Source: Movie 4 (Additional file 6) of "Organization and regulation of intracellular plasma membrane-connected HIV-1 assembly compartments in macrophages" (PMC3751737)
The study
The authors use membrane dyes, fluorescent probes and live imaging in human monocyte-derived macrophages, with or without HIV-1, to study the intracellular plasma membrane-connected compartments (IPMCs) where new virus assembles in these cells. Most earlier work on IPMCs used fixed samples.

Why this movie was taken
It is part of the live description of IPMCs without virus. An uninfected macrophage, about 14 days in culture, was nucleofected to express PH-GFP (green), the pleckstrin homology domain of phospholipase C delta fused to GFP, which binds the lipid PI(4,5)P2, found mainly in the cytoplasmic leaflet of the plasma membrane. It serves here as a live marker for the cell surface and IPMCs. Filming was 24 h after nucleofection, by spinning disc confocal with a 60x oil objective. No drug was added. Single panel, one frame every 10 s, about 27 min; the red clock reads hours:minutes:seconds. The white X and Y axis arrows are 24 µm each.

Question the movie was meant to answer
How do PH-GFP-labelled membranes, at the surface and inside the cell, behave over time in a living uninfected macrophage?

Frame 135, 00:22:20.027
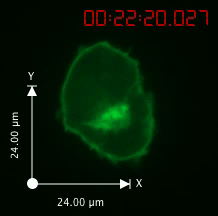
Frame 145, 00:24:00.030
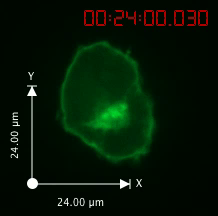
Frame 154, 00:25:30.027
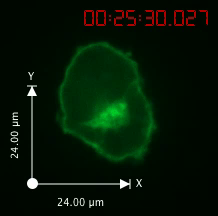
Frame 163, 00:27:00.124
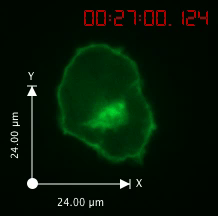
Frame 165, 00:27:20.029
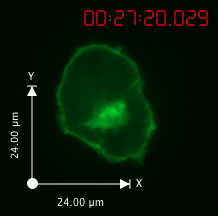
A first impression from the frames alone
The inward line gains a brighter, forked spur at the cortex that outlasts flattening of the notch. Seen: the line is faint for most of the movie. In the last few minutes a clearer spur stands inward from the cortex at the notch. It persists when the notch is nearly flat, becomes briefly forked, then widens into a wedge by the last frame. If the signal were only an optical effect of a concave outline, it should weaken as the notch flattens. Established: connections of 150–200 nm have been described for equivalent compartments in infected macrophages, so a real neck could be below resolution. Inference: this may be the mouth of a membrane invagination moving into focus or widening. It could also be a sheet of cytoplasm squeezed beside a dark body, or a ruffle seen edge-on.

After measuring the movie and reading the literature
Cell-surface end of an internal membrane link brightens
In one living uninfected macrophage, the faint line joining an internal membrane compartment to the cell edge becomes brighter at the edge in the last three to four minutes; the paper already marks this line as a surface connection, and one optical slice cannot show whether the link widened or merely moved into view.

What cannot be tested comes first. There is one optical plane, one probe and one cell, with no extracellular tracer. Whether the line is continuous membrane, and why it brightens, is therefore inference.

Macrophages keep part of their plasma membrane folded inside the cell, in compartments (IPMCs) joined to the surface by narrow links. The reader saw one such line gain a brighter spur at the cell edge late in the movie. The core is real in 1 of 1 cell; several details are not.

A faint line runs from the corner of the compartment to the cortex for most of the movie. One micrometre inside the moving cortex, the ridge rises from 6 grey levels above its surroundings (frames 131-138) to 21 (161-165), against pixel noise of 1.1; 2.4 µm in, the gain is slight. Nearby and left cortex do not brighten in step. But the ridge was already at 14 in frames 101-110 before it dropped, so this is the strongest of two rises, not a first appearance.

The geometry was misread. The spur root lies above the notch, and notch depth stays near 3-4 px instead of vanishing, so 'outlasts flattening' cannot serve as a test. I found no resolved fork and no last-frame wedge.

The late spur is nearly as bright as cortex and well above cytoplasm on both sides, so a membrane link or fold fits best. The inner line is less secure, because it is faint and follows the edge of a dark body. A change of section is a possible cause: the compartment's visible area grows about 15% over frames 100-165 while the cortex holds. That support is weak, since area and spur are unrelated within 145-165 and compartment shape changes little. A changing mouth or a blind ruffle stays open.

Late brightening occurs in 0 of 1 other live PH-GFP movies; the one link measured there is lost from view instead.

The source paper's Fig. 3A' places an arrowhead on this line and calls it a connection to the cell surface; the 25 and 27 min panels display the spur. The text describes links as tubules or apposed sheets. Loss of access is reported in infected cells (PMC3726685), and a channel opening in a deep surface fold in a fixed infected cell (PMC4919869). What is left is an unmeasured detail in one cell. A z-stack time series with an impermeant dye would settle it.

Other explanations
1. Ruffle or fold ending blindly, seen edge-on (0.2): not excluded. The flank carried ruffles until about frame 120 and the gain is confined to the outer 1-2 µm.
2. Cytoplasm squeezed between the dark upper body and the flank (0.1 for the spur): cytoplasm reads 40-54 against 65-74. More plausible for the inner line, which is only 4-8 levels above its right side and follows the edge of the dark region. No marker tests it.
3. Blur from a concave outline (0.05): spur rises while chord depth is flat; at 4 px rho with depth is 0.17 over 100-165. At 8 px rho is -0.46 over 100-165 but +0.40 over 135-165, so the correlations are inconsistent and do not decide.
4. Bleaching, saturation, repeats or compression: rejected for the main gain (about 15 levels against noise 1.1); they make fork and wedge unreliable.

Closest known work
Nearest: PMC3751737 (source, opened): same cell and line, called a surface connection. Left over: only the unmeasured late brightening of its outer end.
PMC3726685 (opened): about one third of HIV compartments admit dextran; access can be lost over 40 min or 11 h. Infected cells, tracer assay, loss.
PMC4919869 (passages opened): EM of an infected fixed cell; a single IPMC channel opens in a deep fold between surface blebs. Similar geometry, no time.
PMC2743285 (passages opened): 150-200 nm tubules up to 5 µm, occasionally reaching the surface, infected fixed cells; a real neck can be below resolution here.
PMC3342280 (abstract only): compartments largely inaccessible to small tracers.

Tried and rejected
A first profile along a hand-set path included cortex in its flanks and gave erratic contrast near the junction; replaced by column profiles at fixed x and at fixed distance from the tracked cortex. The polar unwrap has sectors spoiled by axis graphics and blanks, so it is supporting only. Notch thresholds 35 and 45 agree; 55 fails in frames 132-147. Cortical width as a focus measure returned invalid values on the right; focus remains undecided. The second link in Additional file 7 could not be tracked. Searches found nothing closer.

